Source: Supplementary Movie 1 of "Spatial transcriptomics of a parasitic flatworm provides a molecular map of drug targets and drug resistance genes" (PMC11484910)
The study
The authors map gene expression in cross sections of adult F. hepatica, a parasitic flatworm, and use the map to choose possible drug targets. One is a protein kinase C beta, which they test by culturing adult flukes with the inhibitor ruboxistaurin, with triclabendazole as the reference drug.

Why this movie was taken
It is the solvent control of that test. One adult fluke, collected from the bile duct of an infected rat, is filmed in a culture dish after 72 h with DMSO only (no inhibitor), in RPMI medium with 5% chicken serum kept at 37 °C and 5% CO2; medium was refreshed every 24 h. Worms were viewed with a stereo microscope at 10x magnification and scored for motility from 3 (normal) to 0 (dead). There is a single panel with no fluorescent marker; colours are those of the worm and the lighting. Scale bar 500 µm (bottom left). The frame interval and clip length in real time are not stated, and no clock is printed.

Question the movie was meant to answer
What is the motility of a solvent-treated adult fluke after 72 h in culture?

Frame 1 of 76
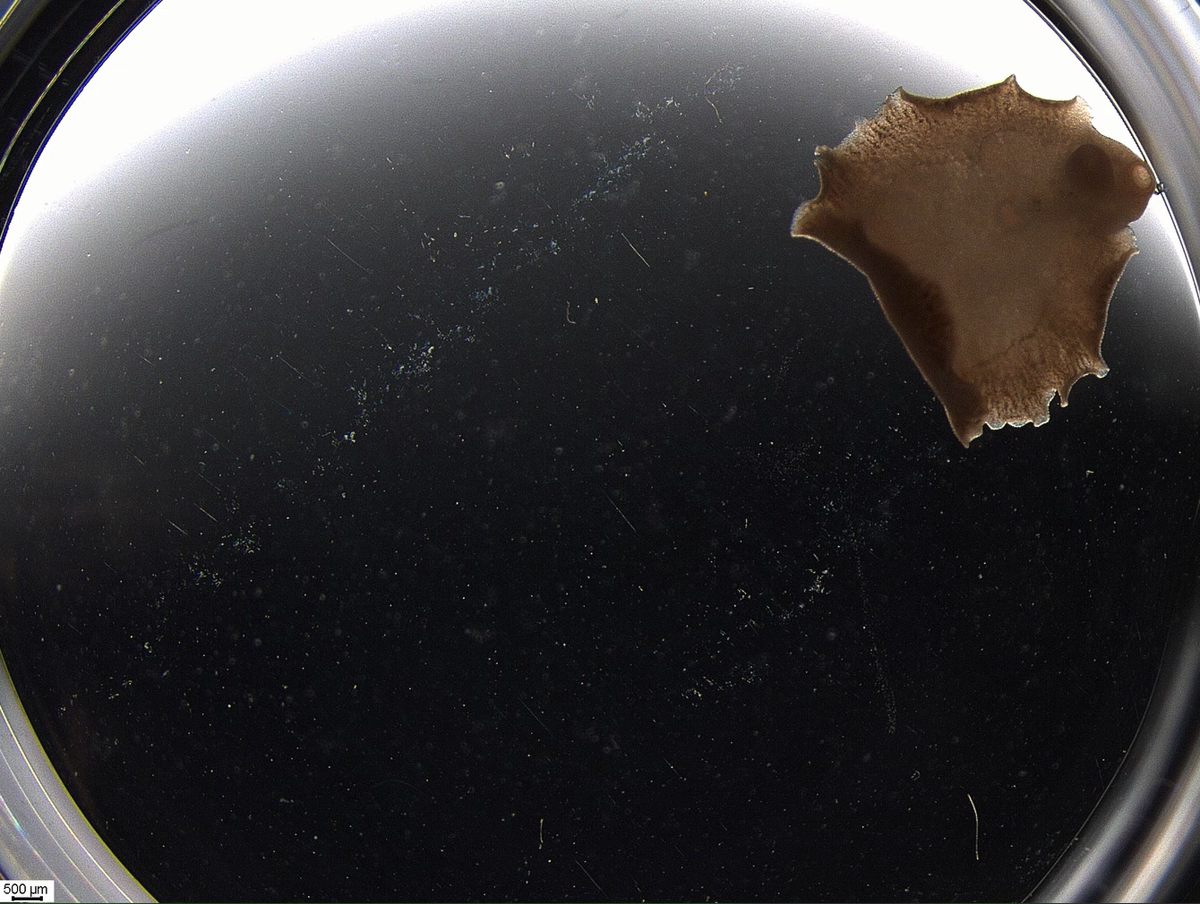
This is an adult liver fluke, a flatworm with no skeleton that moves by squeezing its own soft tissue. Beneath a living syncytial tegument lie circular, longitudinal and diagonal muscle layers, with dorsoventral fibres crossing the body. In flukes generally, circular contraction lengthens the worm, longitudinal contraction shortens it, and nerves coordinate the two from paired ganglia in the head. The mobile anterior cone carries the oral sucker, which opens to the gut, and the muscular ventral sucker that anchors the worm in the bile duct. Here the cone points toward the dish wall, with the small pale ring at its tip probably the oral sucker and the larger dark disc behind it the ventral sucker. The granular tissue toward the margins is probably vitelline gland, perhaps overlapping gut branches.

The test asks whether blocking protein kinase C beta disables this system; this DMSO worm sets the baseline after 72 h.

The fluke is broad and short rather than a flat, extended leaf, with scalloped, puckered margins and a dark flank that is probably folded or thickened. This suggests regional muscle contraction, and the body looks intact, but a still frame cannot separate active tone from a fixed posture, so motility cannot yet be scored.

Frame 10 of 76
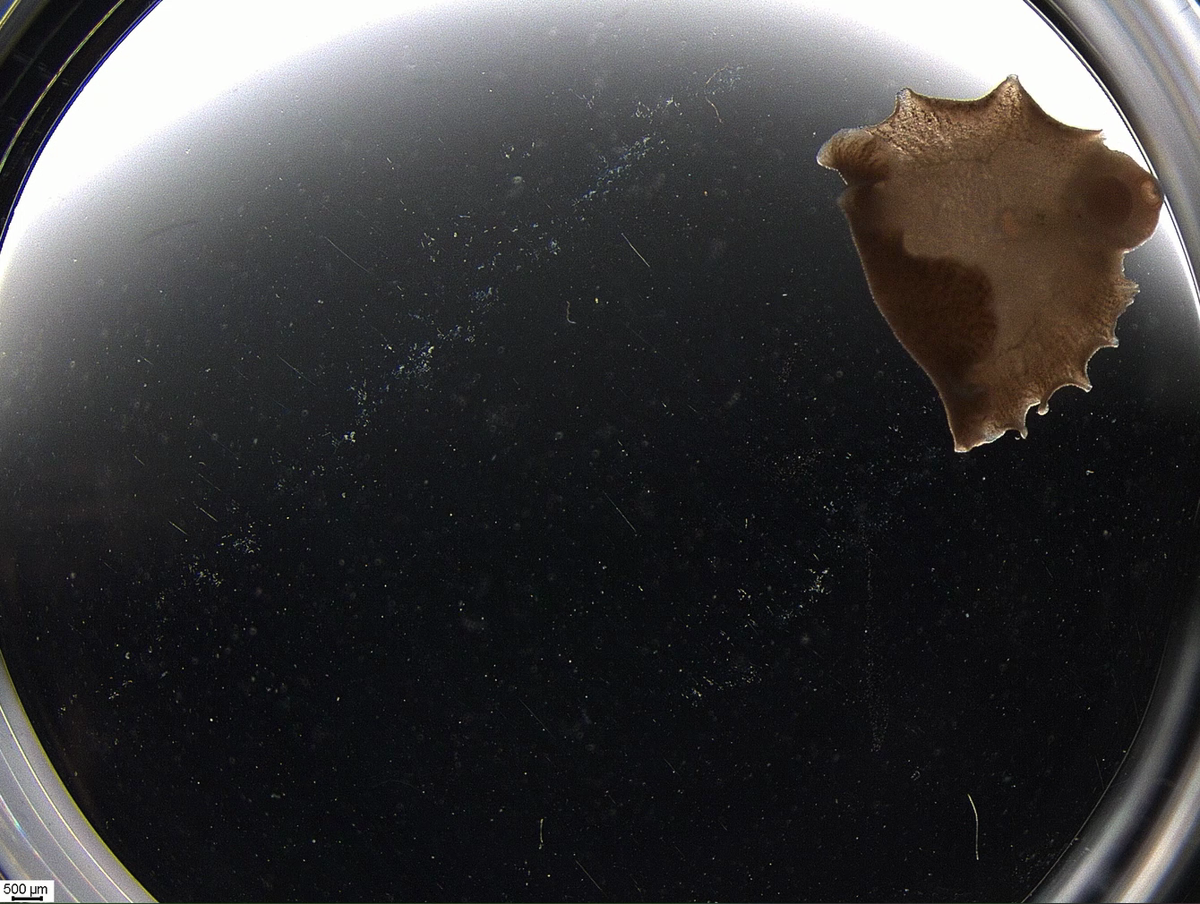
The fluke is actively bending its body, unfolding and then refolding the margin on the side away from the head. The dark flank first narrows as that edge spreads outward and exposes its scalloped rim. The edge then curls back over the body, making a larger, sharply bordered dark flap where two layers of tissue block more light. This settles the earlier doubt: the flank is a reversible fold, not a fixed posture.

Curling probably needs muscle on one face to shorten more than on the other, with the soft parenchyma acting as a hydrostatic support; relaxation or opposing contraction would reopen it. Nearby debris hardly shifts, so a current is an unlikely cause.

The anterior cone shortens, lengthens and shortens again on its own schedule: the centres of the two suckers close from about 0.85 to 0.7 mm apart, part to about 0.8 mm and close once more, consistent with longitudinal contraction there alternating with re-extension. The head stays near the wall, so this is bending rather than travel; sucker attachment cannot be confirmed. Neuromuscular activity clearly survives 72 h in DMSO, excluding a score of 0, but the unknown frame interval prevents judging speed.

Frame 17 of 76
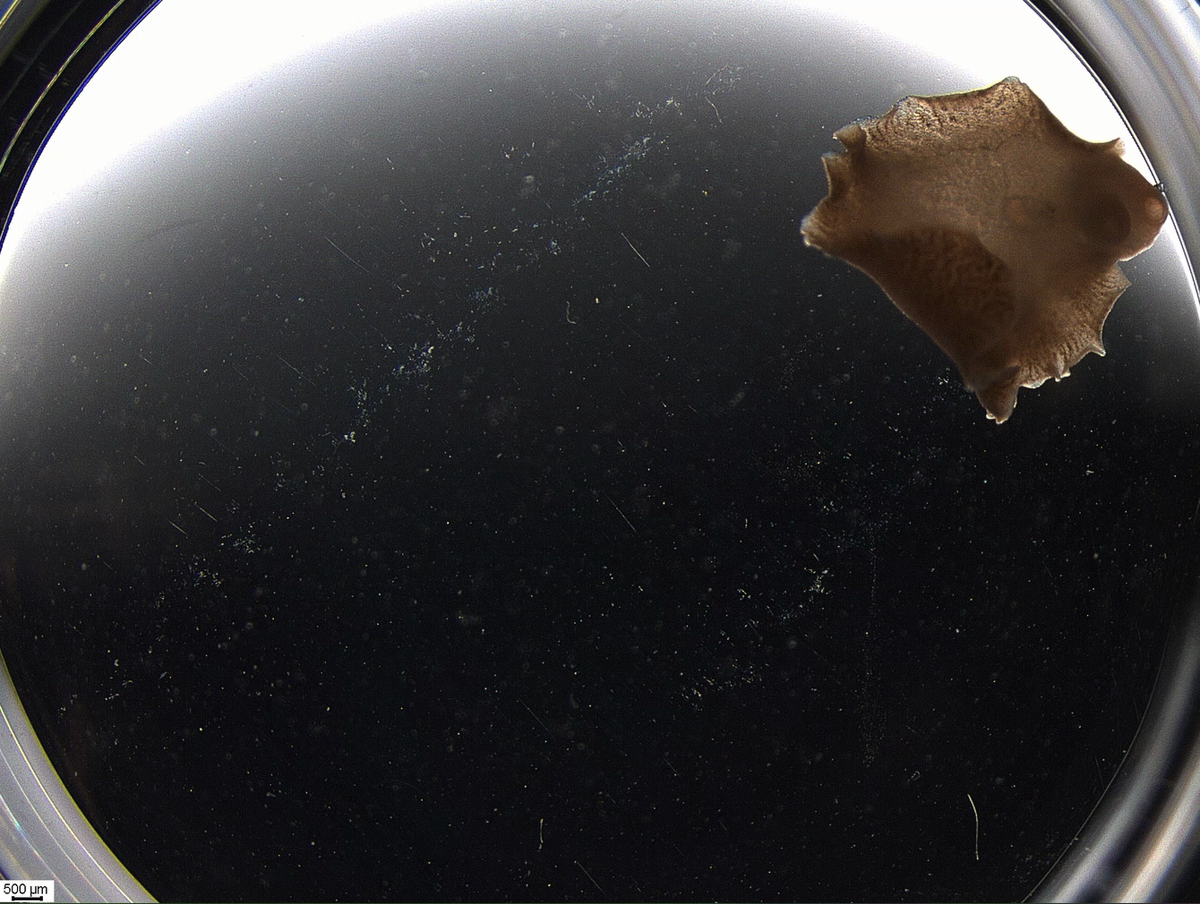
The fluke keeps contracting and shifts the fold across its body. After two repeated pictures, every new one differs, so nothing here shows the worm resting. The rear corner first stretches and then curls into small lobes, and finally uncurls to expose its scalloped rim. The neighbouring tip draws in toward the head by roughly 0.8 mm, and the crease swings to a more oblique line. Tissue is therefore unrolling at one end of the fold while shortening near the other, which suggests different muscle regions acting in sequence rather than one whole-body squeeze. Nerve cords probably coordinate this, though the movie cannot show it.

The flap's surface looks mottled. It resembles the granular margin, so it is probably vitelline tissue carried over with the folded edge, although a wrinkled tegument could add to it. The sharp points along one flank become blunter, so at least part of the scalloping reflects changing muscle tension or curling.

The anterior cone tapers slightly, but the head stays near the wall, so the worm is still reshaping itself without travelling. Moving several regions argues against only residual twitching, favouring preserved motility in the control.

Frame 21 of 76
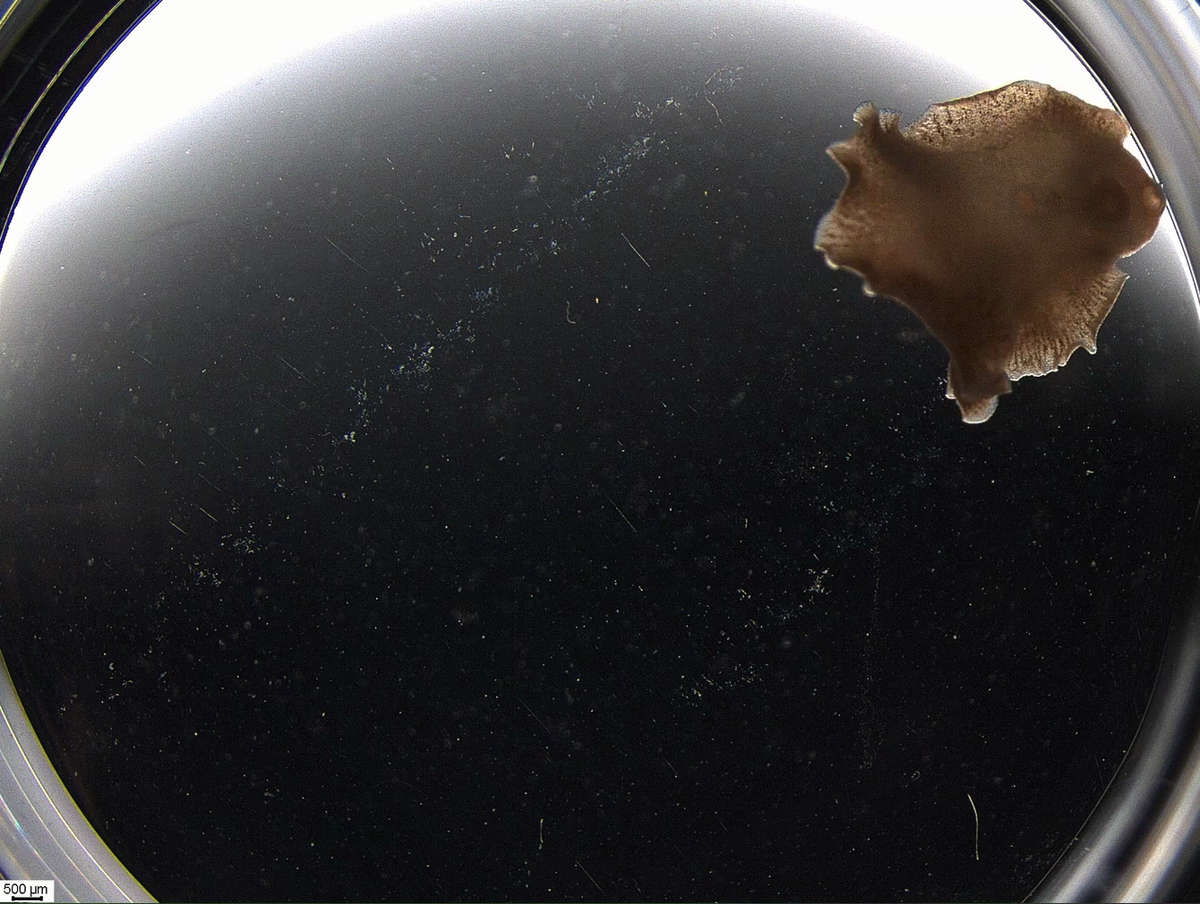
The fluke is releasing the large fold while contracting elsewhere, so its bending shifts around the body again. The dark flap shrinks and its sharp crease fades as scalloped edge emerges along that flank. At the far corner, two lobes separate and then overlap. The opposite rear margin curls up and a dark crease deepens beside it, suggesting that muscle relaxes or is opposed in one region while another shortens.

At the front, the smooth, dark, curled rim between two points behind the cone unrolls into a granular shoulder that spreads toward the wall and nearly closes the notch, leaving the cone looking short and blunt. Release of the muscle that curled this edge probably brings the shoulder out, with longitudinal contraction of the forebody perhaps adding to it. The mid-body darkens and its internal organs blur, which fits thickening, although lifting out of focus would look similar.

The head stays at the wall. Varied, reversible movement in each new picture further supports good motility in DMSO.

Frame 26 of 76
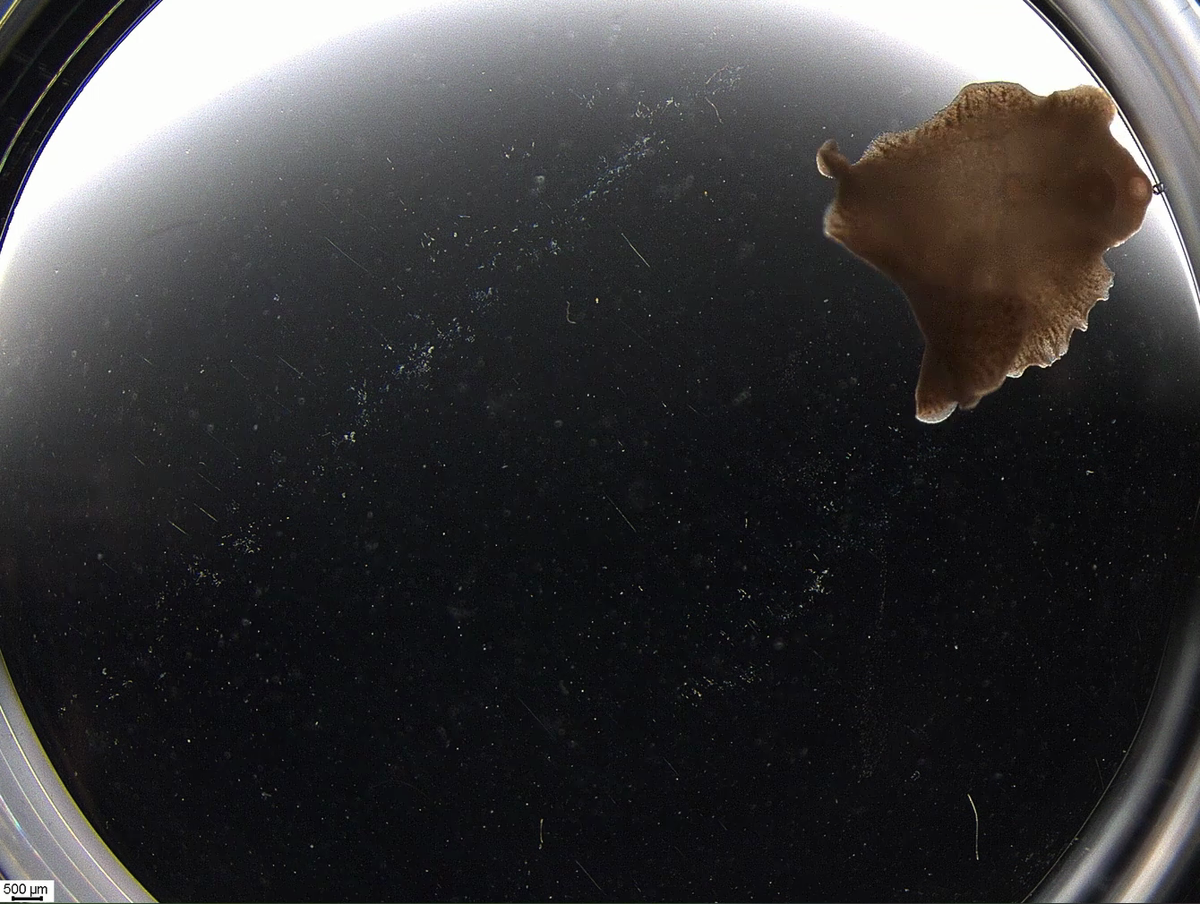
The fluke keeps bending at its edges while the forebody now draws back slightly from the dish wall. At the rear corner, the two frilly lobes gather into a narrow flap that rolls into a hook, and the margin beside it pulls smooth. The overlapping lobes at the far corner merge into one drawn-out tip. Muscle probably shortens more on one face of the hook, while contraction across the tip squeezes it longer.

The flank behind the head becomes more finely ruffled and a dent forms in the opposite shoulder, consistent with muscle shortening along each edge and gathering the tissue. The body's projected area falls by nearly a tenth, as expected if more tissue is curled over or thickened.

Both suckers shift back together by roughly 0.3 mm, with little change in their spacing, so the forebody moves as a unit. This suggests the ventral sucker is not firmly anchored. Independent movement at both ends further supports good motility in DMSO, although the unknown interval between pictures still prevents judging rate.

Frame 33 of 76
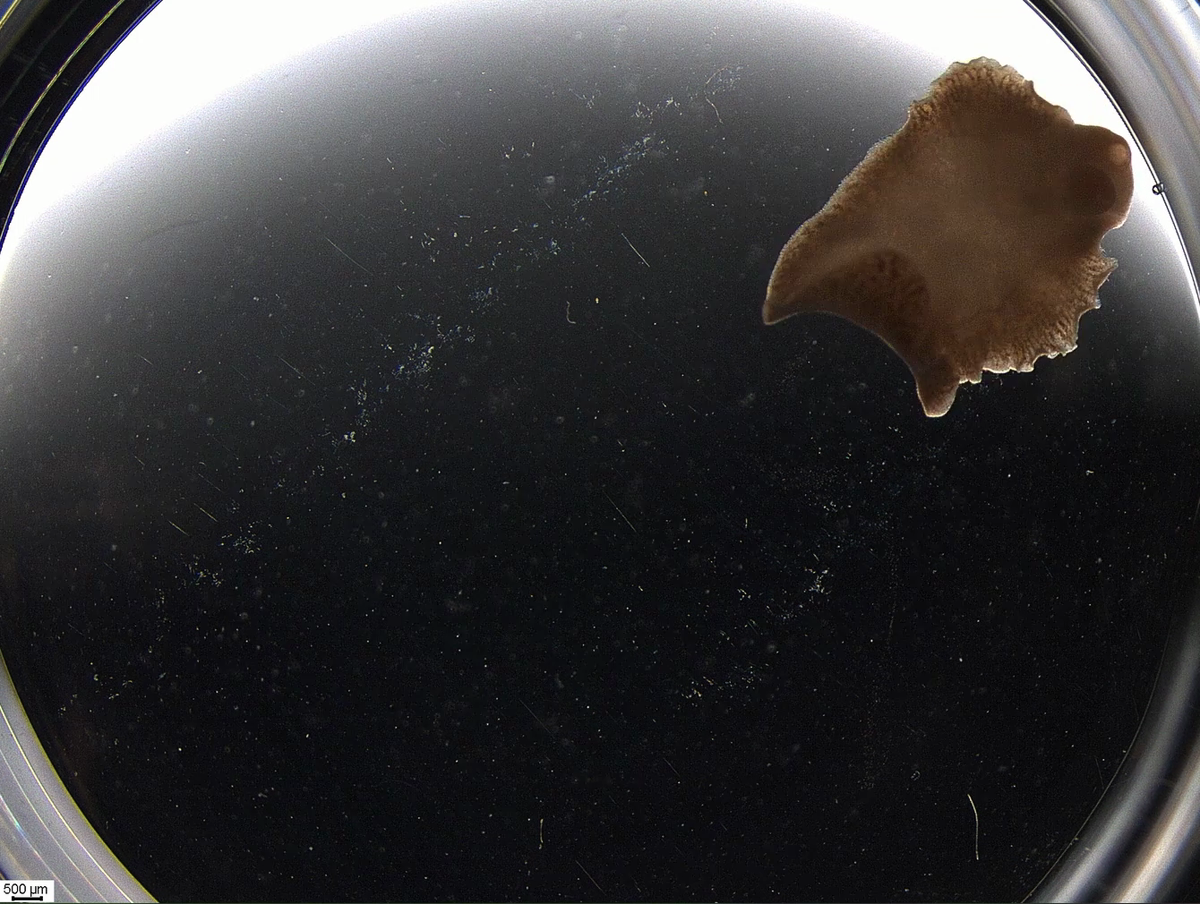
The fluke unrolls its rear hook into a broad lobe, refolds the neighbouring margin, and then bends its head sideways. The dark flap first widens again while the hook stays curled. The hook then opens and stretches backward, the edge between the two rear tips curls over the body, and the lobe finally narrows to a point as the flap shrinks to a crescent. Release of the shortened face probably opened the hook, with circular or transverse muscle squeezing the soft tissue lengthwise.

At the front, the oral sucker swings roughly 0.6 mm toward the flank whose shoulder flattens and puckers, and the cone retreats from the wall. Longitudinal muscle probably shortens more on that side. The ventral sucker ends close to where it began, so the cone bends around it, although it drifts along the way and attachment remains unproven.

Steering the head while independently reshaping the rear looks like coordinated behaviour, supporting good motility in DMSO. The body still makes little net progress.

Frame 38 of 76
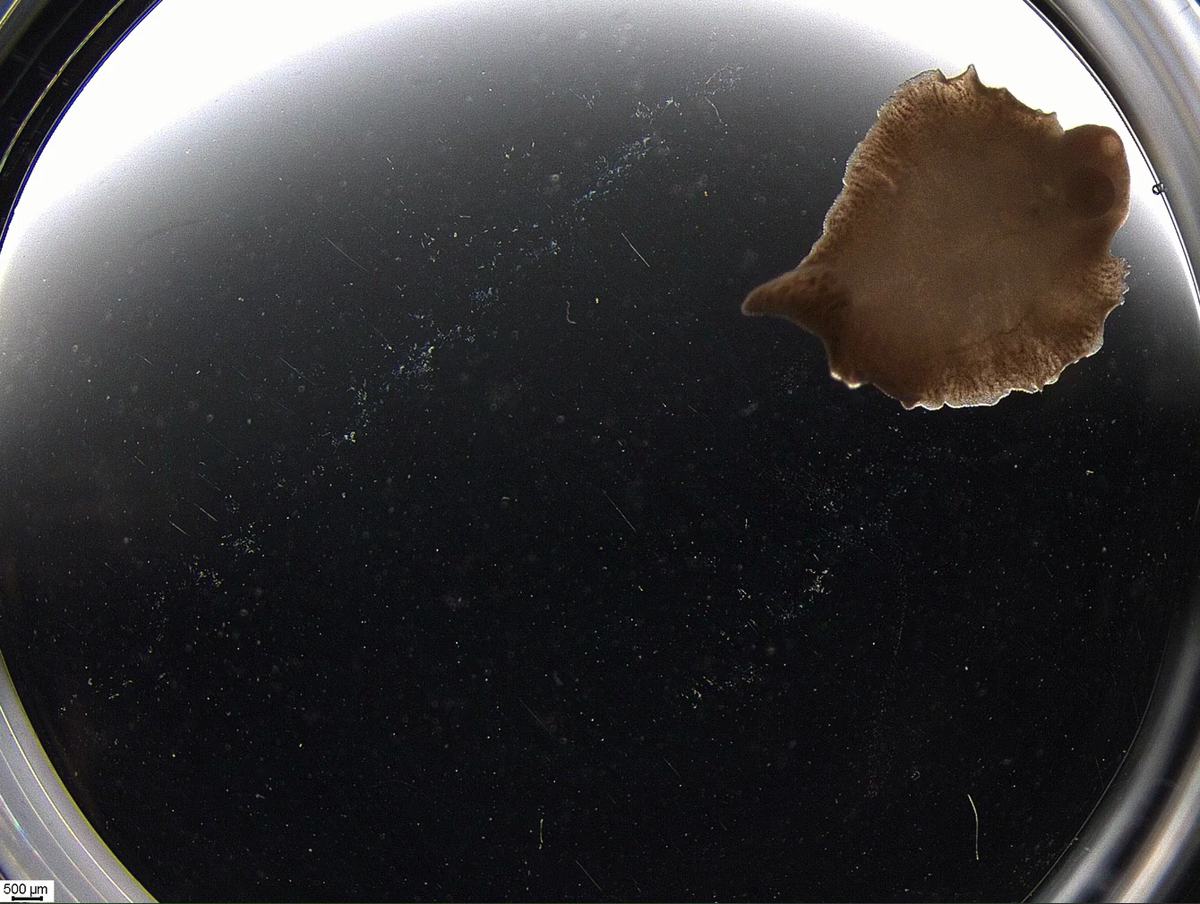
The fluke opens the fold between its two rear tips and draws the remaining tissue into a narrow tail, so its outline begins to resemble a leaf. Before this, the flank on the far side of the tail shortens: its smooth edge puckers into a ruffled rim and the fold briefly broadens. The other rear tip then uncurls, and the flap collapses quickly to expose continuous scalloped margin. Relaxation on the folded face, or contraction opposing it, probably unrolled the sheet. Circular or transverse muscle may be squeezing the tail longer, although its mottled darkness suggests it is still partly curled.

The forebody stays quieter, with the ventral sucker almost in place and the cone lengthening slightly beyond it. This fits a firmer hold than during the earlier backward shift, but body weight or friction could explain it too. The sucker's sharper edge suggests that the forebody has flattened or come into focus.

A complete reversal of so large a fold further supports good motility in DMSO.

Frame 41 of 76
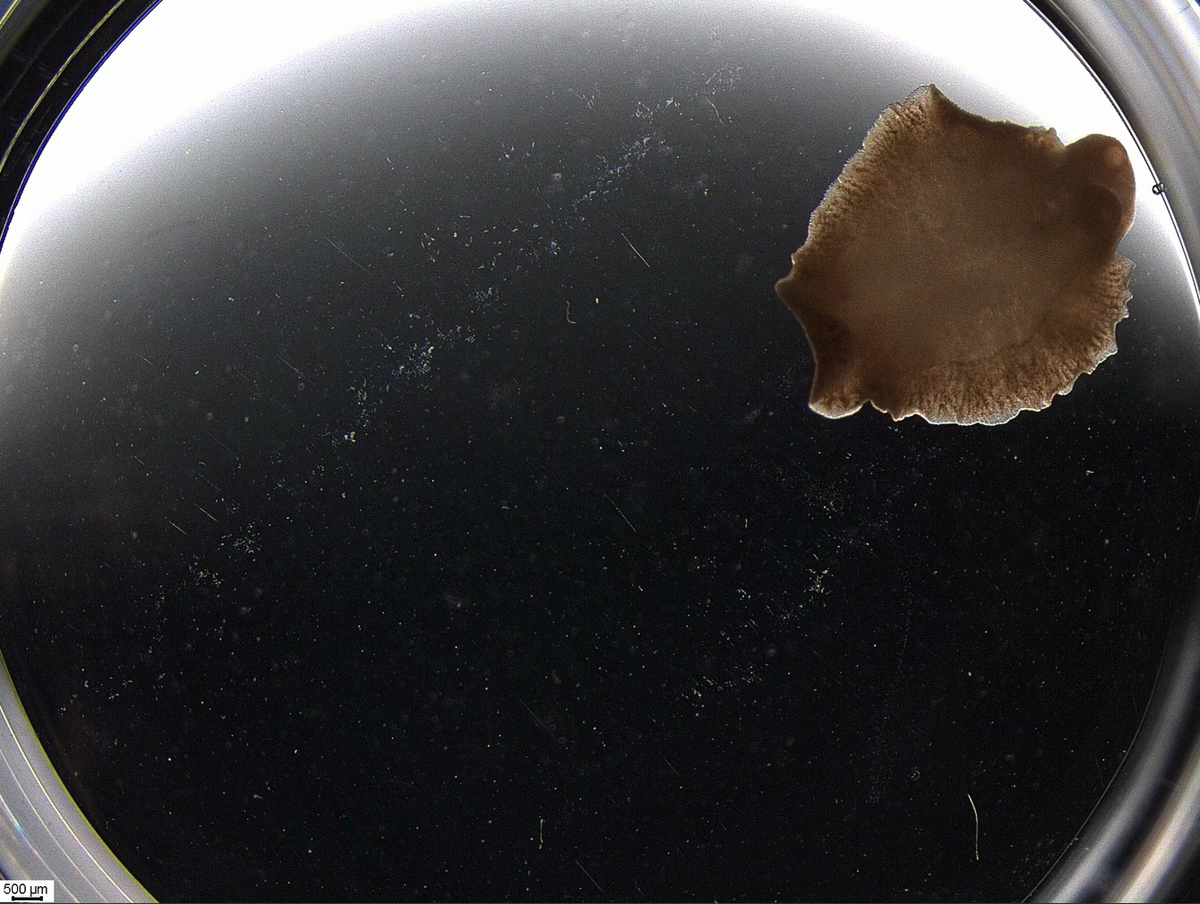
The fluke withdraws its narrow tail and refolds the rear, so the leaf-like outline was a passing posture. The tail tip pulls in by roughly 0.6 mm and becomes a blunt corner while the neighbouring rear corner pushes outward. The margin between them straightens, and a dark, smooth-edged fold returns beside it. Longitudinal muscle probably shortens the tail as the muscle squeezing it narrow relaxes, letting the soft tissue spread sideways, while uneven shortening of the two faces recurls the edge.

A second fold now forms at the front: the flank behind the head loses its points and becomes a smooth, darker rim, probably curled over.

Both suckers shift together along the wall by roughly 0.25 mm, weakening my suggestion of a firm ventral-sucker hold. That sucker's outline blurs into a crescent, consistent with the forebody tilting or thickening.

Quick reversal of the tail, after one apparently repeated frame, further supports good motility in DMSO.

